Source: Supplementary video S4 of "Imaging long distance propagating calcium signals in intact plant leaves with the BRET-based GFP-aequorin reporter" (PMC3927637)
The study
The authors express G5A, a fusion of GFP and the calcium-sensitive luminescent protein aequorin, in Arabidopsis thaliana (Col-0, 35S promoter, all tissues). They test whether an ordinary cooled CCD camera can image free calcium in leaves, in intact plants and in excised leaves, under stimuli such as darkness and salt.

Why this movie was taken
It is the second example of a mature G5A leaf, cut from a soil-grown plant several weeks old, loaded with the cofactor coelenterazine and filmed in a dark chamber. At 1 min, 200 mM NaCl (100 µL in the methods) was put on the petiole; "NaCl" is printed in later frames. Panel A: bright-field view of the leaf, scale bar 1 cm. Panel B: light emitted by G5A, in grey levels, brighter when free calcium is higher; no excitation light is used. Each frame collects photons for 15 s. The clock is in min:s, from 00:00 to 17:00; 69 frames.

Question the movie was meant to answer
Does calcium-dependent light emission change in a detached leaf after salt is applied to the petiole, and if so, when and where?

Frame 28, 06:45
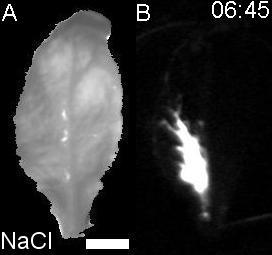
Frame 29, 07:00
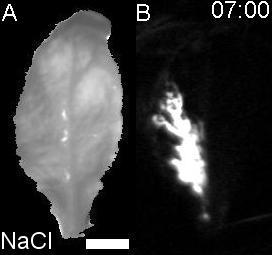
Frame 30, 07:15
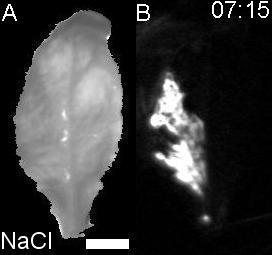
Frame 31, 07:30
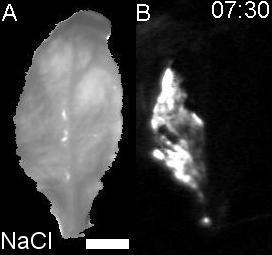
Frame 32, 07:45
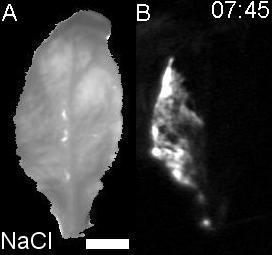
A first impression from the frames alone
Compact foci crawl toward the cut end at a steady 0.03 mm/s, a direction and pace that could suggest phloem or a slow vascular relay. Seen: the second wave leaves a round focus moving baseward. The third leaves two, one in the petiole from 11:15 and one on the basal midrib from 12:45 to 14:45. All move at about 0.03-0.035 mm/s, stay compact and do not spread as a halo. Established: phloem of a mature leaf normally exports toward the petiole. Diffusion should slow with distance and broaden, whereas a steady compact focus fits a relay or carried stimulus. Inference: phloem-guided movement, slowed by cutting, was not considered in the notes. An active relay in vascular parenchyma is the main alternative.

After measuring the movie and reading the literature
Slow calcium spots creep back toward the cut
In one salt-treated cut leaf, two of three calcium waves running toward the tip also left small bright spots (three in all) that crept the other way, toward the cut, several times more slowly; the source paper already plots such a backward wave in another leaf, and whether phloem sap carries it was never tested.

No movie here tests a cause: there is no tracer, phloem block, mutant or salt-free leaf. Phloem carriage is therefore neither shown nor excluded.

The spots are real. In movie S4, two of three waves leave compact foci that creep toward the cut, three foci in all. The first wave leaves none. They stand above the quiet petiole and the picture does not drift. The wave-2 focus covers 3.1 mm at 0.028 mm/s but slows and widens. The wave-3 midrib focus covers 4.3 mm at 0.035 mm/s and does neither. The wave-3 petiole focus goes 1.5 mm and slows to 0.006 mm/s while fading. So the reader's 'steady, compact, same speed' fits one focus of three fully.

Where do they start? The wave-2 focus traces back to its wave's first bright spot within a pixel. The wave-3 petiole focus is compatible with that but loosely. The midrib focus traces to a later spot, six frames after its wave began, on a line about 0.8 mm beside the main fast strand. Tipward fronts run at 0.09-0.18 mm/s, although wave 2 crosses the petiole too quickly to be timed there. Whether the midrib focus re-fires cells is undecided.

The simplest reading is a wave leaving a point on a vein in both directions, slowly toward the cut. The cause is inference. Published work attributes fast vascular calcium waves to bulk flow and describes slower, decelerating local waves, with salt waves starting at scattered points on veins. The slow limb could be local spread without flow. Against this, the two clearest foci are 2-4 times faster than those local waves and one does not slow, which keeps an active relay open; flow in a severed petiole may also reverse. The phloem idea has direction and one steady focus on its side. One focus nearly halts, a neighbour stops while another moves on, and injured sieve tubes seal; none is decisive.

The other detached leaf, S3, has one backward branch, but it advances about 1 mm and then jumps to a newly lit spot, so its speed is rough. The whole-plant movies cannot serve as controls.

The source paper states and plots the backward wave in S3, slower than the tipward one, and offers S4 as a repeat. Figures 6 and 7 concern whole plants and do not show it. What is left is a measurement of three foci in one leaf. Useful next tests are a xylem dye, a phloem tracer and local petiole cooling in the same leaf.

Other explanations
1. Phloem bulk flow carrying an agonist (first reader), about 15%. For: direction; constant speed and width of the midrib focus (1 of 3). Against: the wave-3 petiole focus slows to 0.006 mm/s; an upper wave-2 spot stops while the lower one moves on; PMC3700381 reports P-protein sealing of injured arabidopsis sieve tubes. None is decisive: flow could fall after cutting and differ between sieve tubes. I found no measured sieve-tube velocity in a paper I could open, so speed was not used against it.

2. Active cell-to-cell relay throughout (electrical, or calcium with reactive oxygen), about 25%. For: constant midrib speed. Against: does not alone explain why speed depends on direction. It overlaps the best explanation.

3. Diffusion from one fixed point, under 5%: a peak would broaden in place, not travel 3-4 mm. Wave-2 widening fits some spreading.

4. Artefact (drift, speck, retreating tail, saturation), under 3%: drift 0-0.1 px; a dark gap separates each focus from the fast wave; 6-9 frames long.

5. Salt solution entering from the cut: wrong direction, under 3%.

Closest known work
Nearest: PMC3927637 (the source, opened). Same reporter, salt and detached leaf; the backward, slower wave is plotted for leaf S3. Left as new: only the measurement of three foci in leaf S4.

PMC9586480 (opened, results passages): seedlings; vascular waves 100-500 um/s, slowing local waves, salt waves starting at varying points on veins, dye and calcium moving with similar dynamics both toward base and tip. Differs: no fast and slow limbs from one start point in the passages read. Its equal treatment of both directions also means it does not predict the asymmetry unless flow differs.

PMC9923213 (opened, passages): review of xylem elicitor movement, including toward the base of wounded leaves and flow reversal in a severed petiole. That reversal would oppose a simple 'flow is always tipward' reading.

PMC10511701, PMC12411437, PMC3700381, PMC3685801 (opened, passages): touch-induced calcium spreading toward the petiole; glutamate-receptor channels in phloem and xylem contact cells; sieve-tube sealing; phloem flow review without an arabidopsis velocity in the passages read.

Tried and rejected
Drift (0-0.1 px). Single-frame specks in frames 43 and 54. Square-root law: weakly tested, not preferred. Re-firing of the same tissue: suggested by 3x3 pixel series, then undecided after lateral fits; two-strand fits had residuals up to 16 grey levels. A strand-by-strand tipward speed for wave 2 failed: rows light together, and the fit gave a meaningless negative value. My first claim that every fast wave leaves a focus was wrong (2 of 3 waves) and is withdrawn, as is the claim that S3 independently confirms the slow speed. Two searches for phloem velocity gave no usable number.

